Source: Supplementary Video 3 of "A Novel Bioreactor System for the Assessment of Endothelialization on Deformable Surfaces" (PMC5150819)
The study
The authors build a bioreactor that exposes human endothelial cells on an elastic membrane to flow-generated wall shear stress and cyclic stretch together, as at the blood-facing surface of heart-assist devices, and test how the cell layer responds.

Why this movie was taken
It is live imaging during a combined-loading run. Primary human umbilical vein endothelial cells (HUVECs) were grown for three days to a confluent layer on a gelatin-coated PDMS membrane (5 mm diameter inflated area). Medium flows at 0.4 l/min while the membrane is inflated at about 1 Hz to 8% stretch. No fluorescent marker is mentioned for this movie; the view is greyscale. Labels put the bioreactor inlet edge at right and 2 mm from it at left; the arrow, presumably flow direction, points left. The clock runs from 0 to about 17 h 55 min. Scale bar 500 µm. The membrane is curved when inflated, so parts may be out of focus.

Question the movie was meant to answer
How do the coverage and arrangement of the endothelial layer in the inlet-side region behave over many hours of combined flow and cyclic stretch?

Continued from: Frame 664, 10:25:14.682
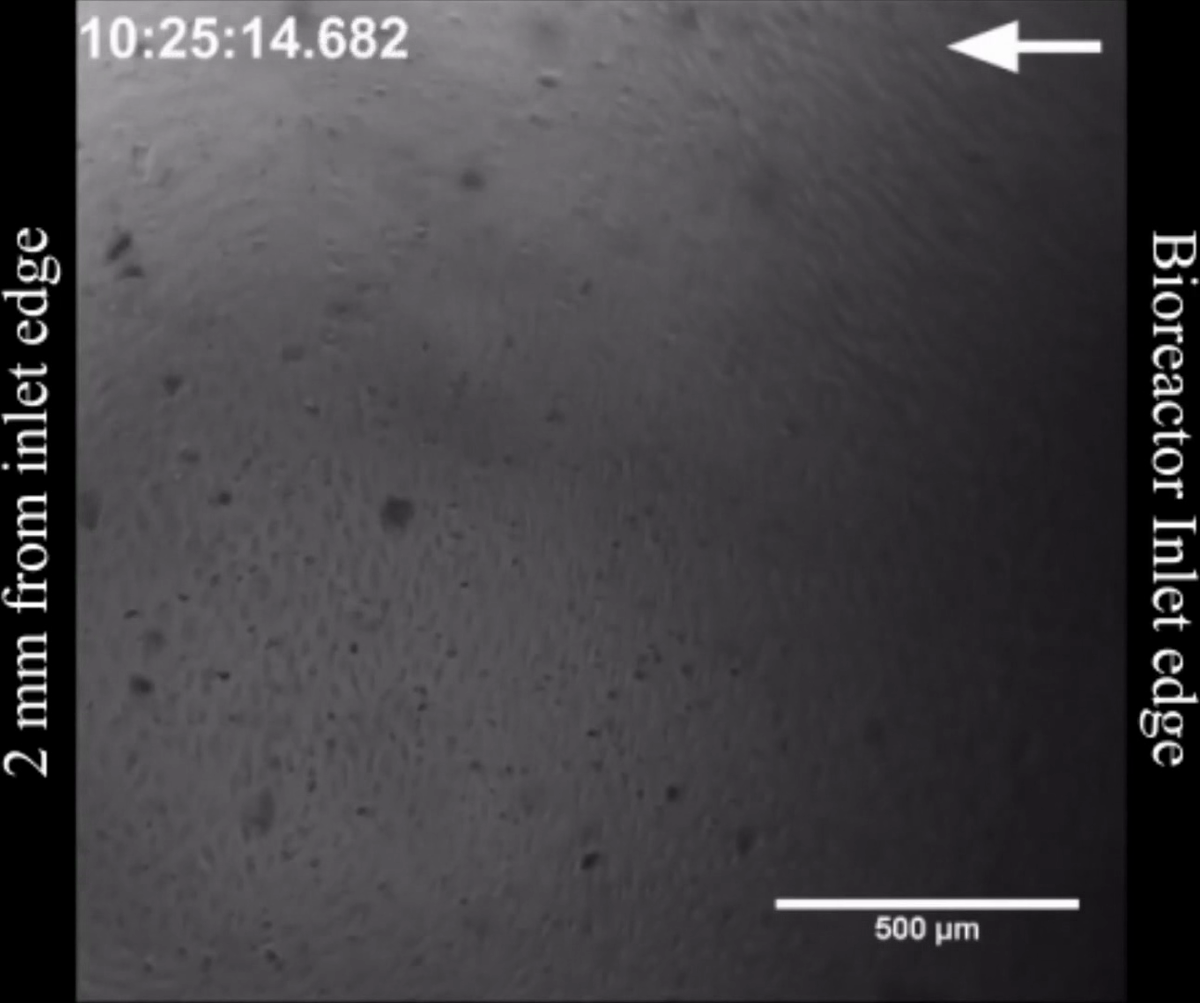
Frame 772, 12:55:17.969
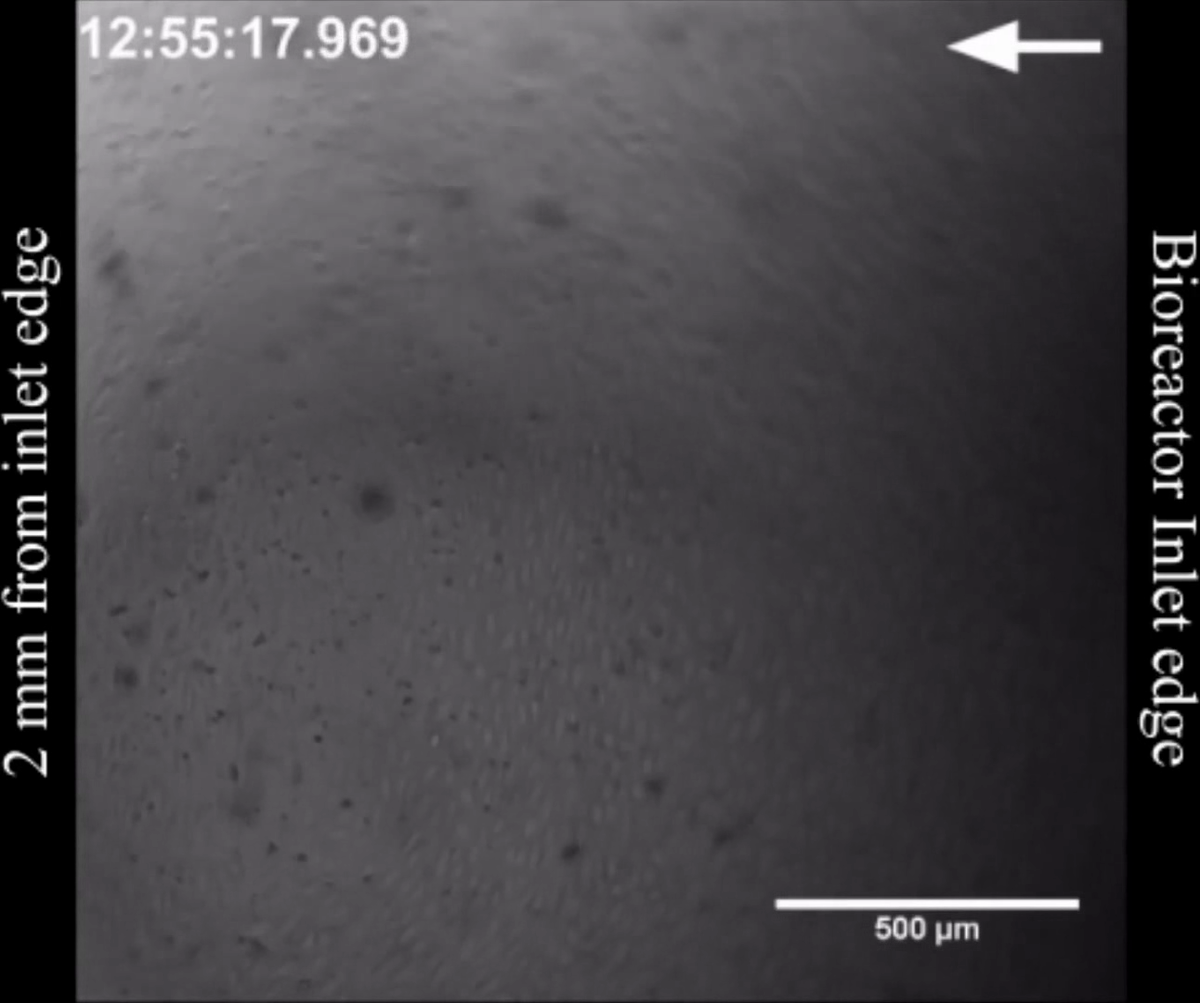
The endothelial layer is still attached and shows no resolvable gap after another 2.5 hours and about 9,000 stretch cycles, and it is caught in a strongly relaxed phase now. Most of the change falls after 12:30: lasting landmarks lie about 20 µm farther downstream near the 2 mm end and up to 40 µm toward the inlet, with upper ones drawn down and lower ones up. This convergence is elastic recoil. It ends roughly 10 µm or more beyond the most relaxed positions reached between 4:10 and 7:30, so a slow shift of the membrane or the imaged field probably adds to it.

The large body that arrived at 10:25 moved about 15 µm relative to the cells around it by 10:50 and then stayed put, as expected of something resting on the sheet before it stuck. The oldest large body has kept its place among its neighbours to within a few micrometres. Another body appeared in the upper layer by 12:05 and has stayed, probably debris or a detached clump.

Ovals near the 2 mm end fade while ones farther toward the inlet stand out as lighter spots, as a focus shift would produce. The crosswise order of mid-layer cells persists.

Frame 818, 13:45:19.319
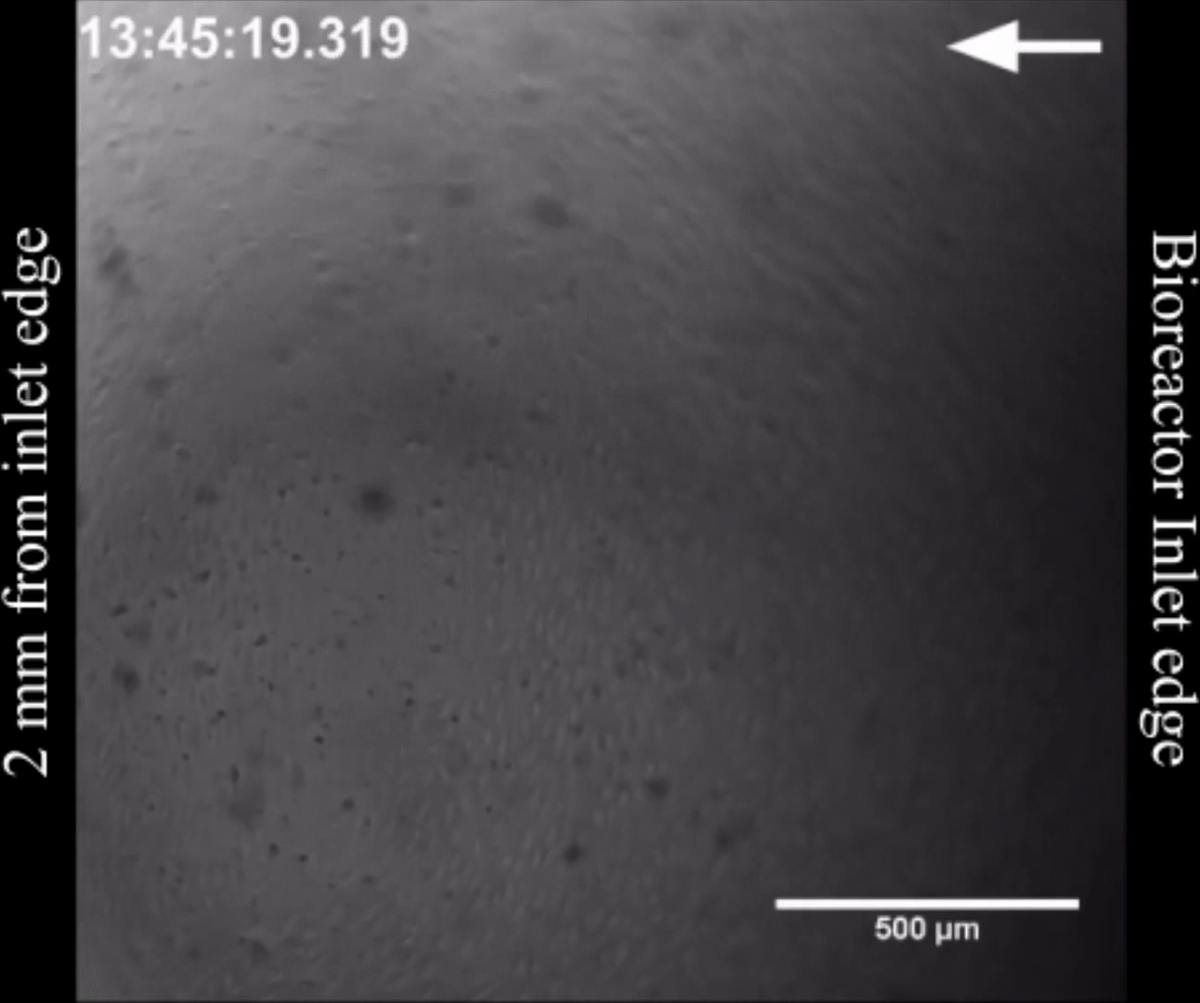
The endothelial layer keeps its grip and arrangement through another 50 minutes and about 3,000 stretch cycles, and it is caught in a similarly relaxed phase. Matching landmarks lie within about 5-8 µm of their earlier places. That leaves little room for flow dragging the sheet or cells crawling together. Junctions and adhesions must therefore still be carrying the load, though neither is resolved. Within 0.2 s of the 12:55 view, inlet-side landmarks sprang back about 13-17 µm upstream. At least part of that large recoil was therefore elastic, while slow drift remains likely for the rest.

No new large body has clearly lodged, and the existing ones, including the oldest, stay beside the same neighbours, so material is not building up steadily.

The oblique relief toward the upper inlet side is clearer, probably through focus, while mid-layer ovals remain nearly crosswise. Neither domain has visibly turned over this interval. Faint cell relief also continues across the dim flank to within roughly 0.4 mm of the inlet edge, so the layer probably covers that flank too; the last strip beside the edge is too dark to judge.

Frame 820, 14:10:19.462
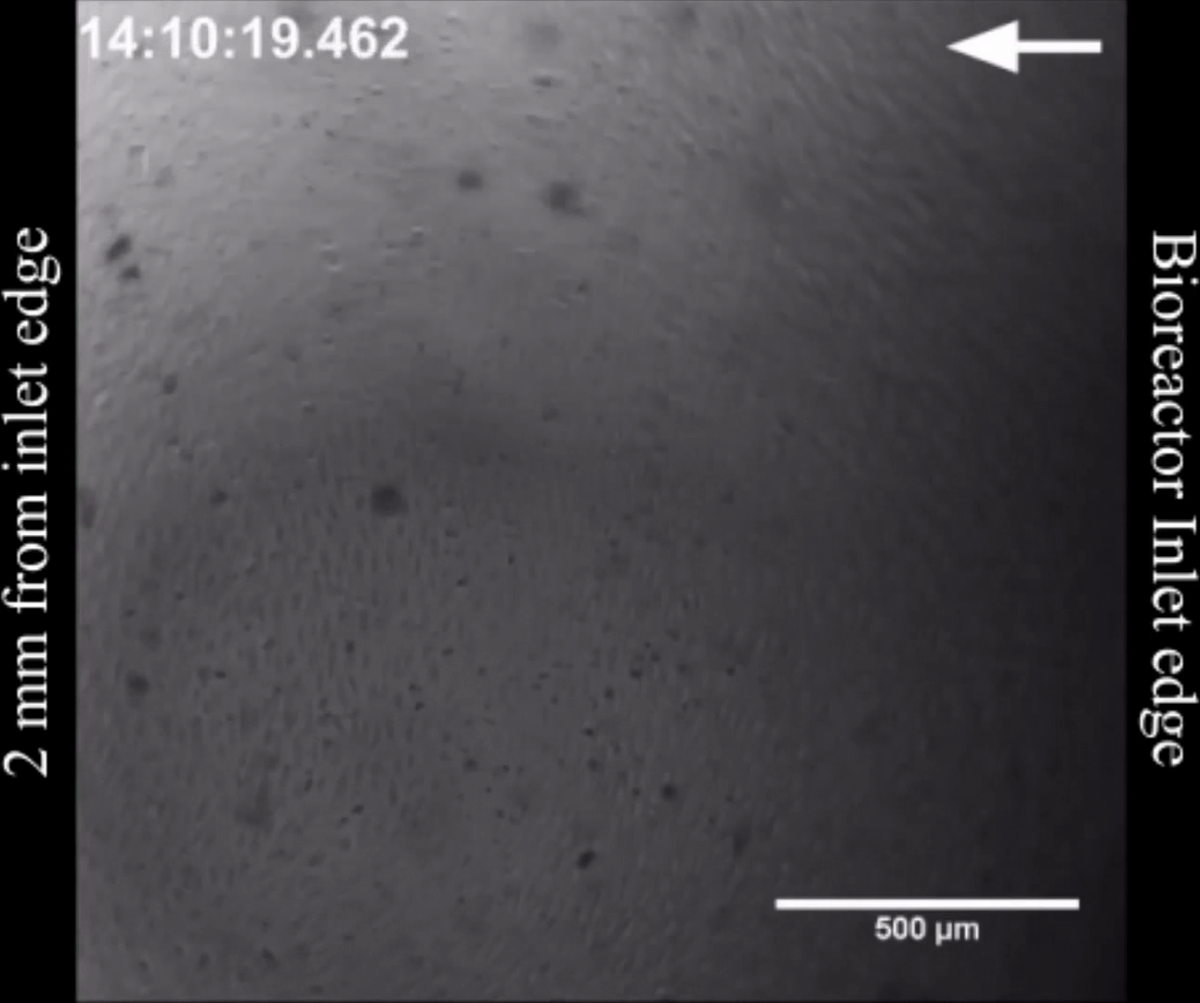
The endothelial layer is being stretched again with its membrane, not migrating, after another 25 minutes and about 1,500 cycles. Lasting landmarks lie about 10 µm nearer the inlet at the 2 mm end and about 30 µm nearer it on the inlet side; upper ones have moved up by roughly 12-20 µm and lower ones down by 7-12 µm. The spread is about 2% both along and across the presumed flow in projection, so the cells feel strain in both directions, though tilt could contribute.

Much of the large recoil seen at 12:55 is thus reversed, but not all of it. The most stretched position the sheet now reaches is still about 10-15 µm downstream of the one it reached at 6:15. The offset is similar across the field, which fits slow drift of the membrane or the view better than flow dragging cells.

With focus shifted, many specks fade downstream while cell relief sharpens among them, and about three quarters or more of the elongated cells there stand within 30° of crosswise. The upper inlet-side slant persists. The established large bodies keep their neighbours, and no gap has opened where cells are resolved.

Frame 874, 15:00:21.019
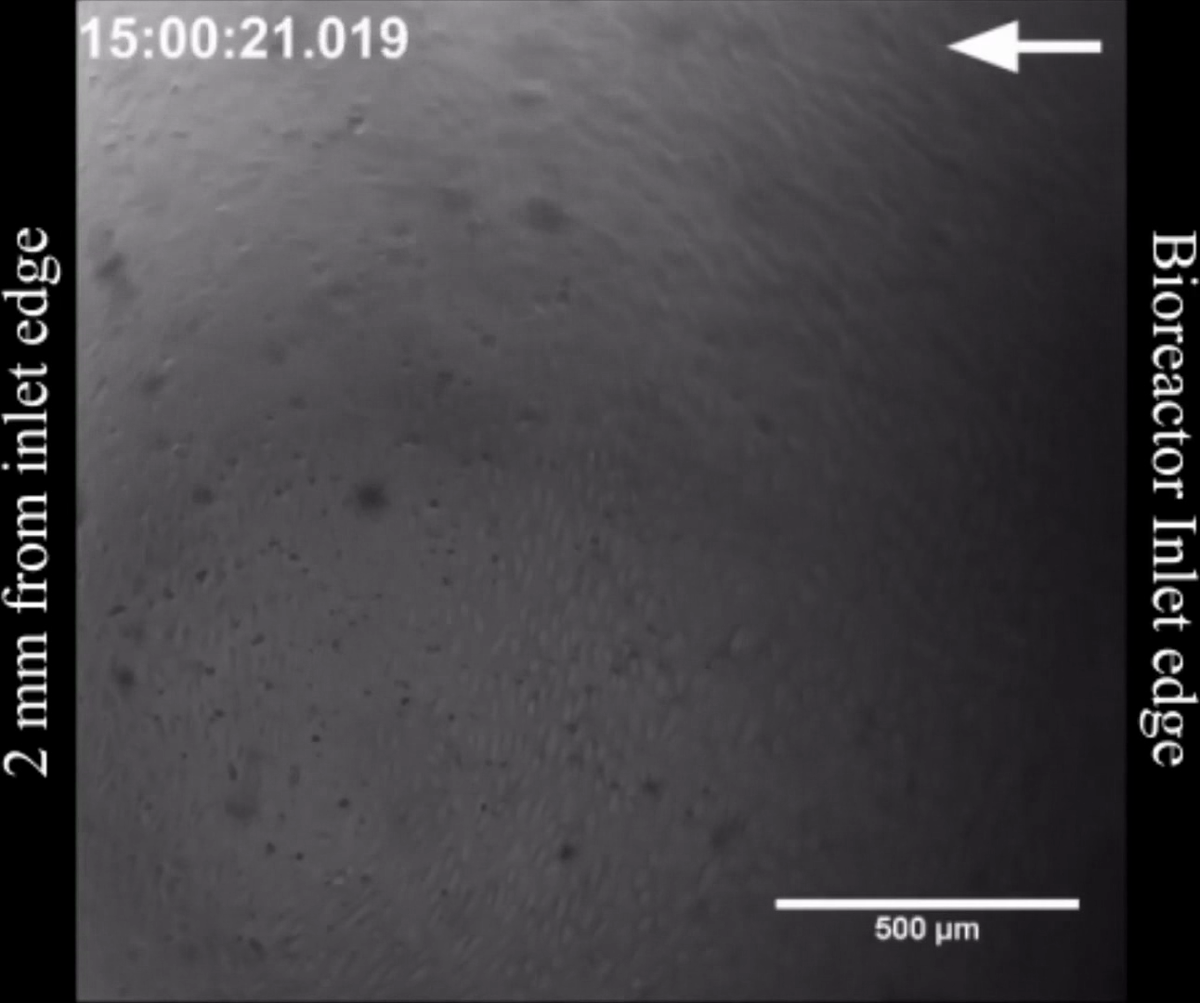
The endothelial layer is recoiling elastically with its membrane, and 50 more minutes and about 3,000 cycles have left its attachment and arrangement intact. Less than half a second before this view, lasting landmarks lay within a few micrometres of their 14:10 places. They then moved downstream together, by about 10-13 µm near the 2 mm end and 40-45 µm toward the inlet. A single cycle thus carries the sheet through most of the shift seen at 12:55. Both the stretched and the relaxed ends of the cycle now lie some 10-15 µm downstream of where they were around six to seven hours, so a slow drift of the membrane or view underlies the pulsing. Junctions and adhesions are probably being maintained under load, though neither is resolved.

Upper landmarks drop about 15-25 µm while those in the lower layer rise only 7-12 µm, which membrane tilt probably accounts for.

The nearly crosswise cells near the 2 mm end fade within that fraction of a second, while mid-layer ovals and the upper inlet-side slant sharpen. Focus thus controls which domains are visible, and neither resolved domain has turned since 14:10. No new large body or gap is evident.

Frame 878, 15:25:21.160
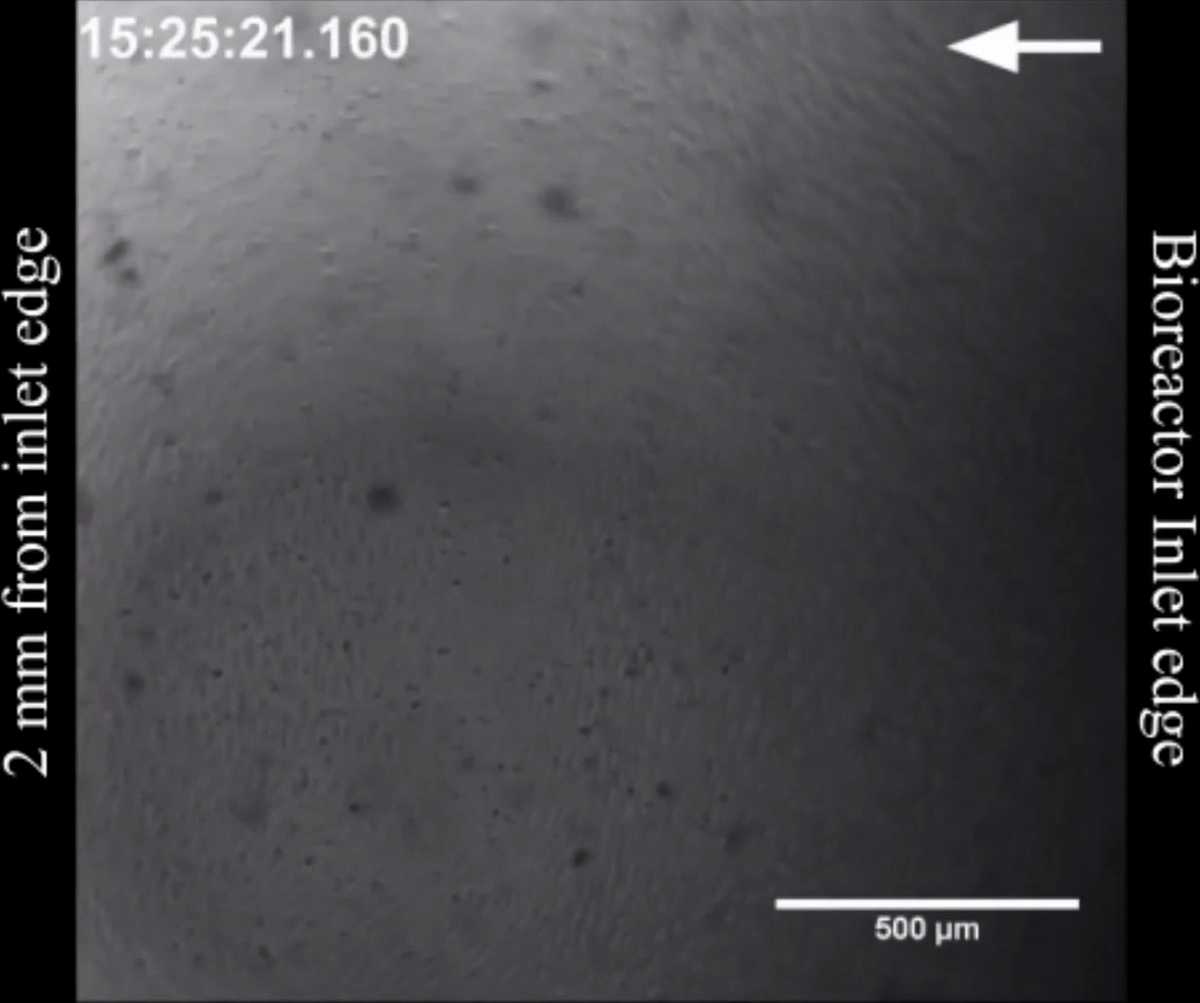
The endothelial layer is being carried back toward the inlet by its inflating membrane, with attachment and arrangement intact after another 25 minutes and about 1,500 stretch cycles. Lasting landmarks lie roughly 8 µm nearer the inlet at the 2 mm end and 30-35 µm nearer it on the inlet side. Upper ones have risen about 12-20 µm, while lower ones have dropped only 5-10 µm. This largely undoes the 15:00 recoil and repeats its uneven pattern, which fits elastic cycling rather than drag, crawling or loosening of the sheet. Integrin adhesions and junctions are probably still passing this load into actin.

Cells standing nearly crosswise near the 2 mm end sharpen again while mid-layer ovals fade, so the earlier fading was not cell loss. Close to 80% of the elongated cells at that end lie within 30° of crosswise, so the alignment reached in the first hours is being maintained. The upper inlet-side slant persists.

A dark body at the 2 mm edge, probably the one that lodged there by 5:00, was carried back into view by the shift. Other large bodies keep their neighbours, and no gap is evident where cells are resolved.

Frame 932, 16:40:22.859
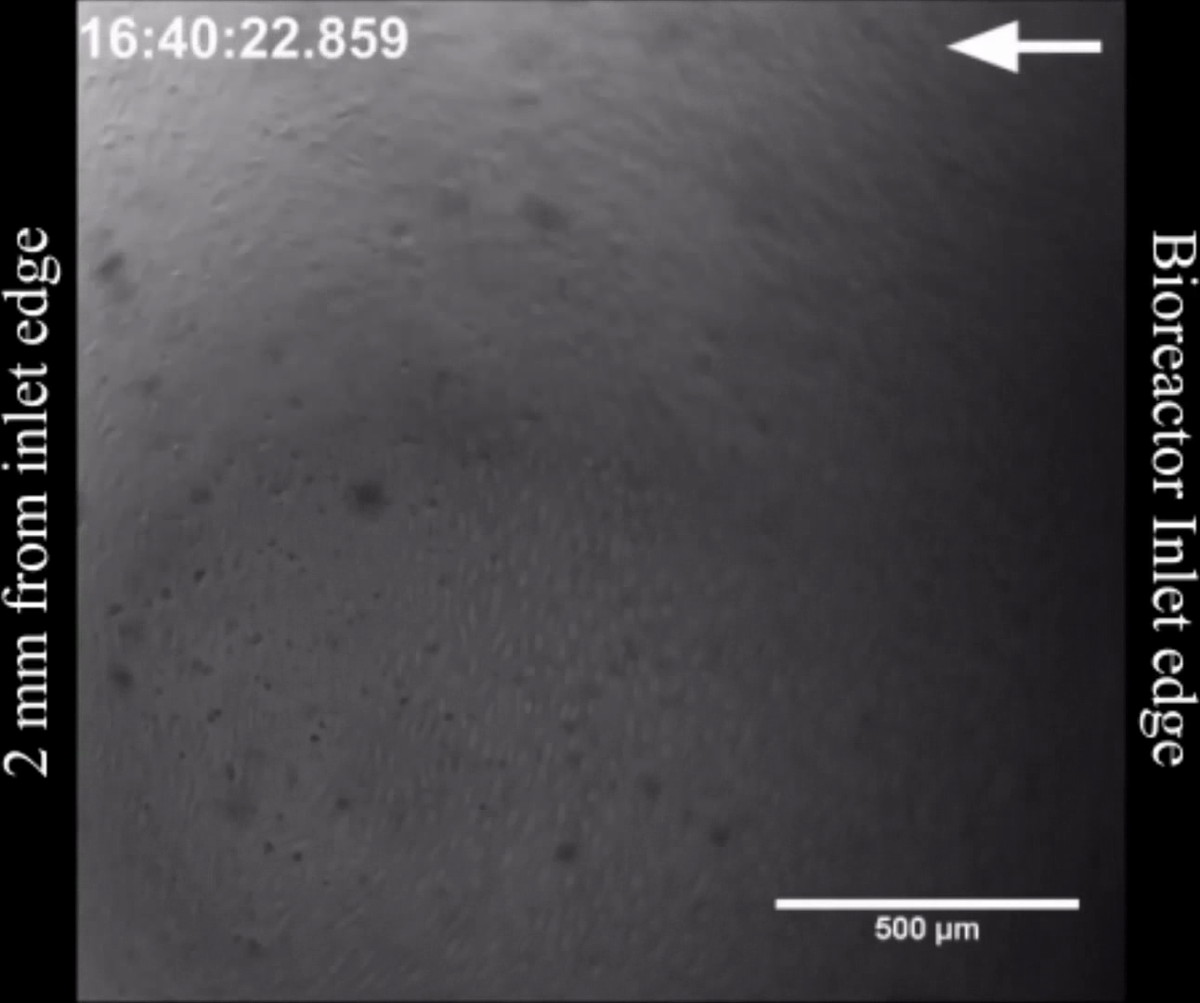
The endothelial layer is elastically shortened with its deflating membrane, and another 75 minutes and about 4,500 stretch cycles have not visibly loosened it. Lasting landmarks lie about 25-35 µm farther downstream, or roughly half that near the 2 mm end; upper ones have dropped about 10-18 µm and lower ones risen no more than about 10 µm. At 15:50 a similar but smaller recoil reversed within 0.2 s, and at 16:15 the sheet was again stretched, so drag or crawling is not needed to explain the present shift.

The dark body at the 2 mm edge has gone out of view with this recoil, as expected if it entered with inflation. No new large body has clearly lodged, and no gap is evident where cells are resolved.

Mid-layer cells, back in focus, still stand nearly crosswise. Moderate steady shear usually aligns endothelium along the flow, but this region carries the membrane's highest shear, and HUVEC layers at 8 Pa have aligned across the flow instead (PMC9165505). High or steeply graded shear is therefore a better candidate than weak shear; stretch along the flow could add to it.

